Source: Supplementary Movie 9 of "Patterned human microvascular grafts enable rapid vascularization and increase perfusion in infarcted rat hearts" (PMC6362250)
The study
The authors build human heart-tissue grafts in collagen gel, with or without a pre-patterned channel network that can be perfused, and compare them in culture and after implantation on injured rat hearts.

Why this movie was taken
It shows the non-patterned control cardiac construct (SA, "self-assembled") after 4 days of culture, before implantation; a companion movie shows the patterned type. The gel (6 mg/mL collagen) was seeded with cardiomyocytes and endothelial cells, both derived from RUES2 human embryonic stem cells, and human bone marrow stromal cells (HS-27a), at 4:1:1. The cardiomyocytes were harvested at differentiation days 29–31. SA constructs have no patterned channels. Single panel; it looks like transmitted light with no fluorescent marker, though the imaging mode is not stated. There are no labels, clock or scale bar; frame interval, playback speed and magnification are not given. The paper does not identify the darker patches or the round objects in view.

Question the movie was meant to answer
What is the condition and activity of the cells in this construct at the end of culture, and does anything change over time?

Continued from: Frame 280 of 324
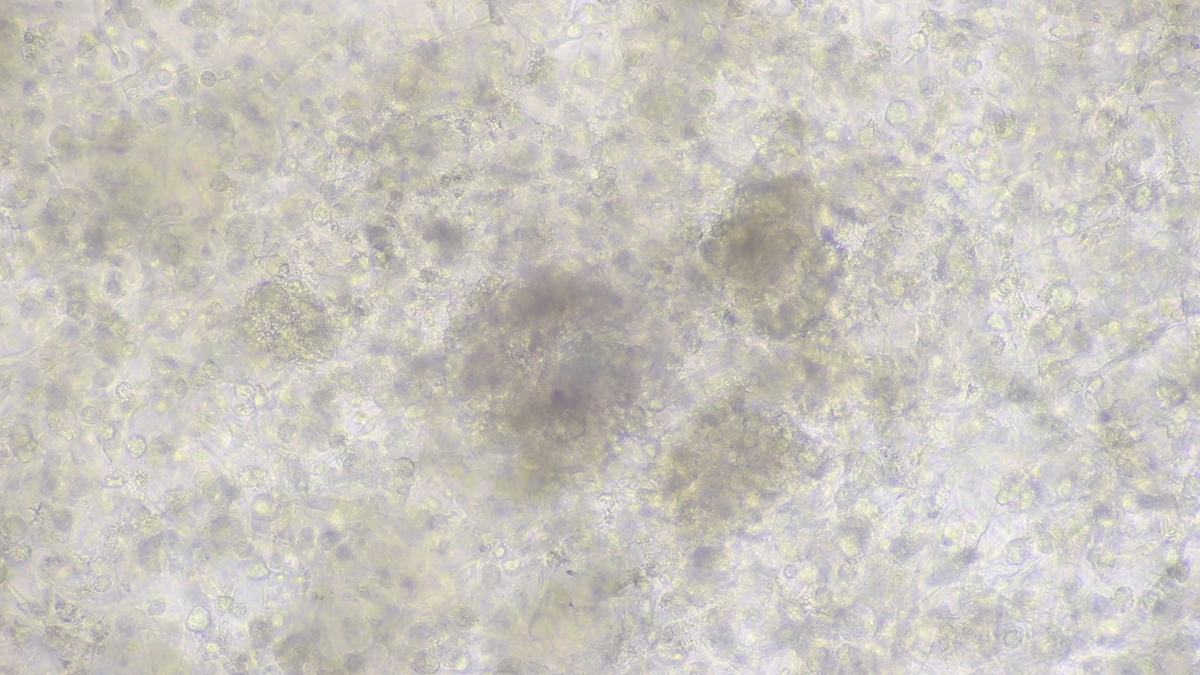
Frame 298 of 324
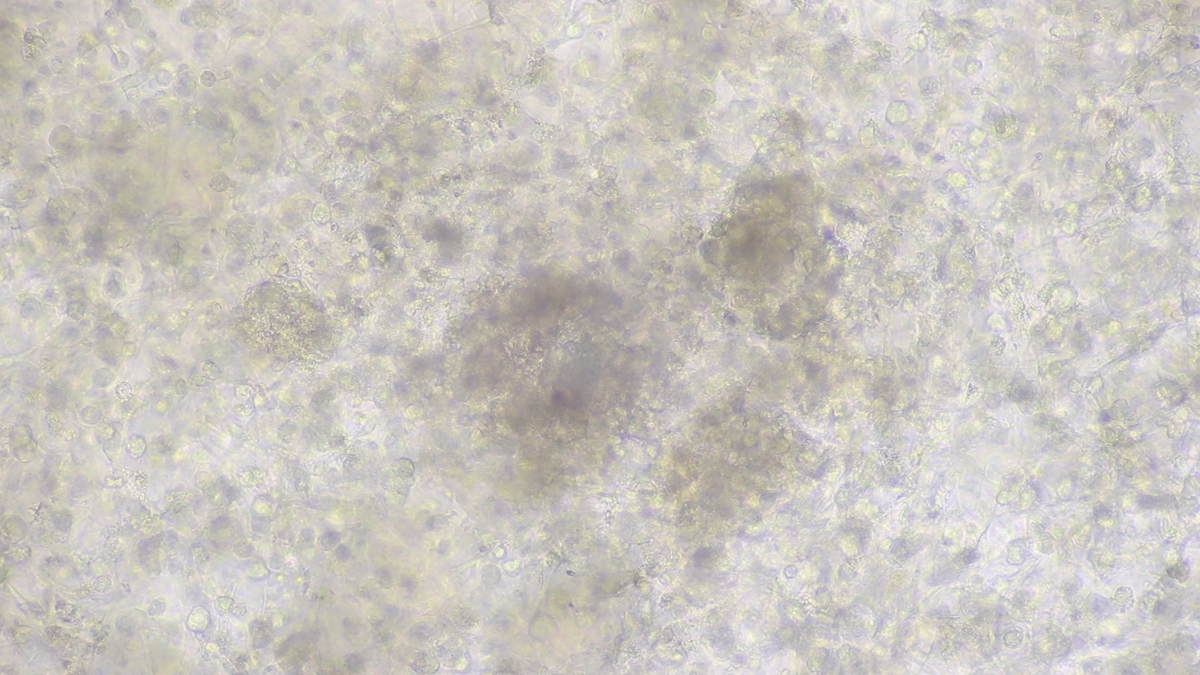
The largest aggregate completes its sixth beat, and then all four clusters rest. It is tightest near frame 285, drawing in the nearby collagen and round cells, and has almost returned to its resting shape at frame 298. The upper cluster finishes relaxing by about frame 284, and the two faint patches below the aggregate let go by about frame 290. The lower and set-apart clusters stay relaxed throughout.

The aggregate's shortening is as large as in its earlier beats despite the late start, so a longer pause or delay has not weakened its contraction. The full recovery of every cluster between rounds suggests that calcium is cleared and crossbridges detach within the available rest, with no build-up of resting tension visible.

Small sites far from the clusters contract during this rest, one relaxing and another beginning to shorten near frame 295. They confirm that scattered cells keep their own time. If the lower cluster holds its interval of about 50 frames, its next beat should begin around frame 306, with the upper cluster and then the largest aggregate following.

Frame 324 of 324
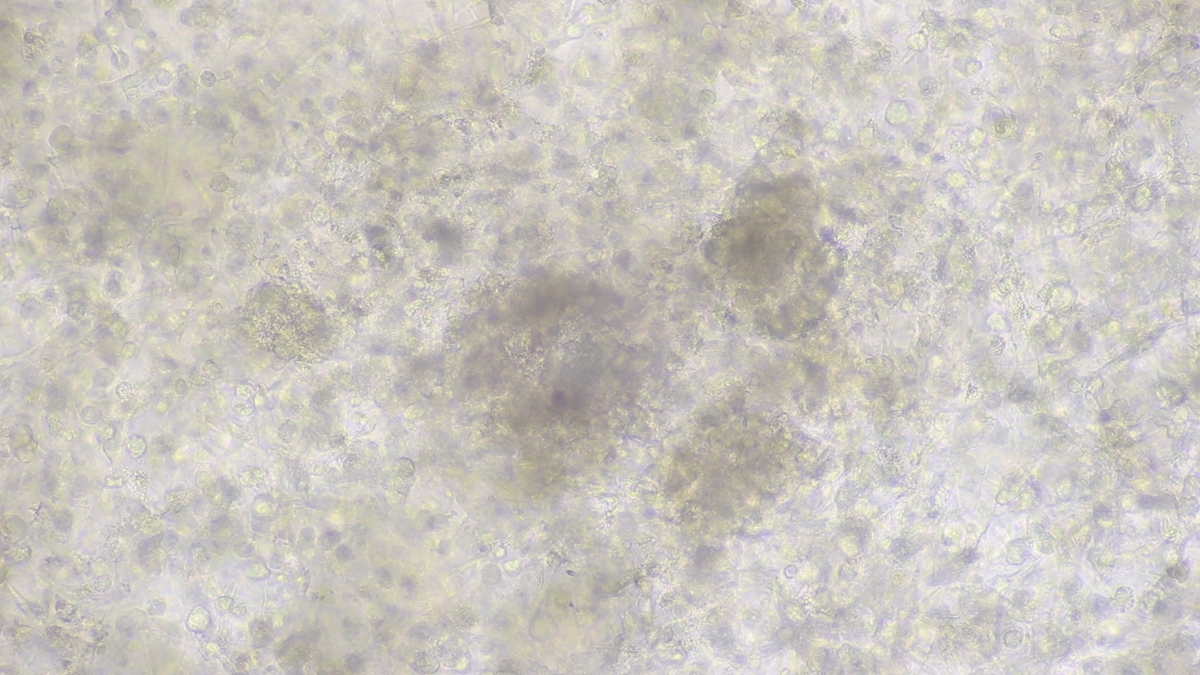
A seventh round begins and the movie ends partway through it. The four clusters rest until about frame 310. The lower and set-apart clusters then start together near frame 311, peak near frame 319 and are about half relaxed at frame 324. The upper cluster begins near frame 320, again about 9 frames after the lower one, and is close to its peak in the last frame. The largest aggregate has not started by frame 324, 13 frames after the lower cluster, which is still within its usual range of delays.

The lower cluster fired about 55 frames after its last start, the longest interval so far, so the rhythm is near-regular. The set-apart cluster, ahead in the first two rounds and behind in the next four, now starts level with it; the two are loosely in step rather than rigidly linked. The two faint patches below the aggregate skip this beat, keeping their alternate pattern.

At day 4 the construct holds living, contracting cardiomyocytes in several clusters and in scattered cells. They do not yet beat as one tissue. Voltage or calcium imaging would be needed to separate delayed conduction from mechanically or independently paced activity.

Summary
This graft is immature heart muscle in collagen, in which four dense clusters, probably rich in cardiomyocytes, beat repeatedly without visible stimulation. In such cells an action potential triggers calcium release and myosin shortens the packed mass; calcium clearance then lets it recoil. Each contraction and release takes about 17 to 20 frames, and each cluster repeats about every 48 to 56 frames, apart from one missed beat. The lower cluster starts near frames 6, 57, 105, 155, 206, 256 and 311, with the set-apart cluster within four frames of it, first ahead and later behind. The upper cluster usually starts about 9 frames after the lower one, but only 5 near frame 160, and it misses the third round altogether. The largest aggregate starts last, near frames 18, 71, 121, 170, 221 and 277, and has not yet fired in the seventh round when the movie ends.

The largest aggregate contracts strongly and draws the collagen and round cells around it slightly inward. Two faint patches below it contract only with the second, fourth and sixth rounds, and for longer. Another faint patch beyond the set-apart cluster, and several small sites scattered in the gel, beat more slowly on their own schedules. The gel recovers after each beat, with no clear migration or compaction.

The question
The movie answers this well for contraction. Many cardiomyocytes are alive, excitable and contracting spontaneously at day 4, including those of the largest aggregate. The four main clusters shorten by much the same amount from first beat to last, so there is no sign of fatigue or strengthening. Timing does vary: the upper cluster drops one beat, and the last rounds bring a late largest aggregate and a longer interval in the lower cluster. Beating is local and staggered, not tissue-wide. In the companion movie of a patterned construct the whole field moves in step, all parts within about one frame of one another. That is one field of each type, with no stated frame rate, so it does not show that patterning causes the difference and does not allow rates to be compared. The movie also cannot identify the cells that stay still, show whether they are dead, or reveal a vessel network.

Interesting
The lower cluster, then the upper, then the largest aggregate: this order holds in every completed round in which all three beat. The delay from the lower cluster to the aggregate, 12 to 21 frames, is about as long as a whole contraction, far longer than good electrical coupling should allow. Few or stromal bridging cells could slow conduction, as fibroblasts do between cardiomyocytes in culture (PMC3123623). Mechanical pulling is another route, since cardiac spheroids joined only by a moving surface can synchronise (PMC8313529). Self-paced clusters drawn toward a common period are a third. I am confident of the order, but not of the cause. Voltage or calcium imaging, with gap-junction block or a cut between clusters, would separate these.

The dropped beats are informative. The largest aggregate fired when the upper cluster did not, so the upper cluster is not a necessary relay, and the aggregate's pull on it did not make it fire. The two faint patches follow every second beat, as weakly coupled or slowly recovering cells would, though a pacemaker of twice the period would look alike. Pacing the lower cluster at different rates while imaging calcium would tell: conduction block should change with rate, and an independent pacemaker should not.

Many separate cells remain round after four days, but some isolated sites, a few of them only one or two cells across, do shorten. Roundness therefore does not mean that a cell is inactive. Cell-type markers with live/dead staining, repeated in softer gel, would test whether dense collagen limits spreading and coupling.

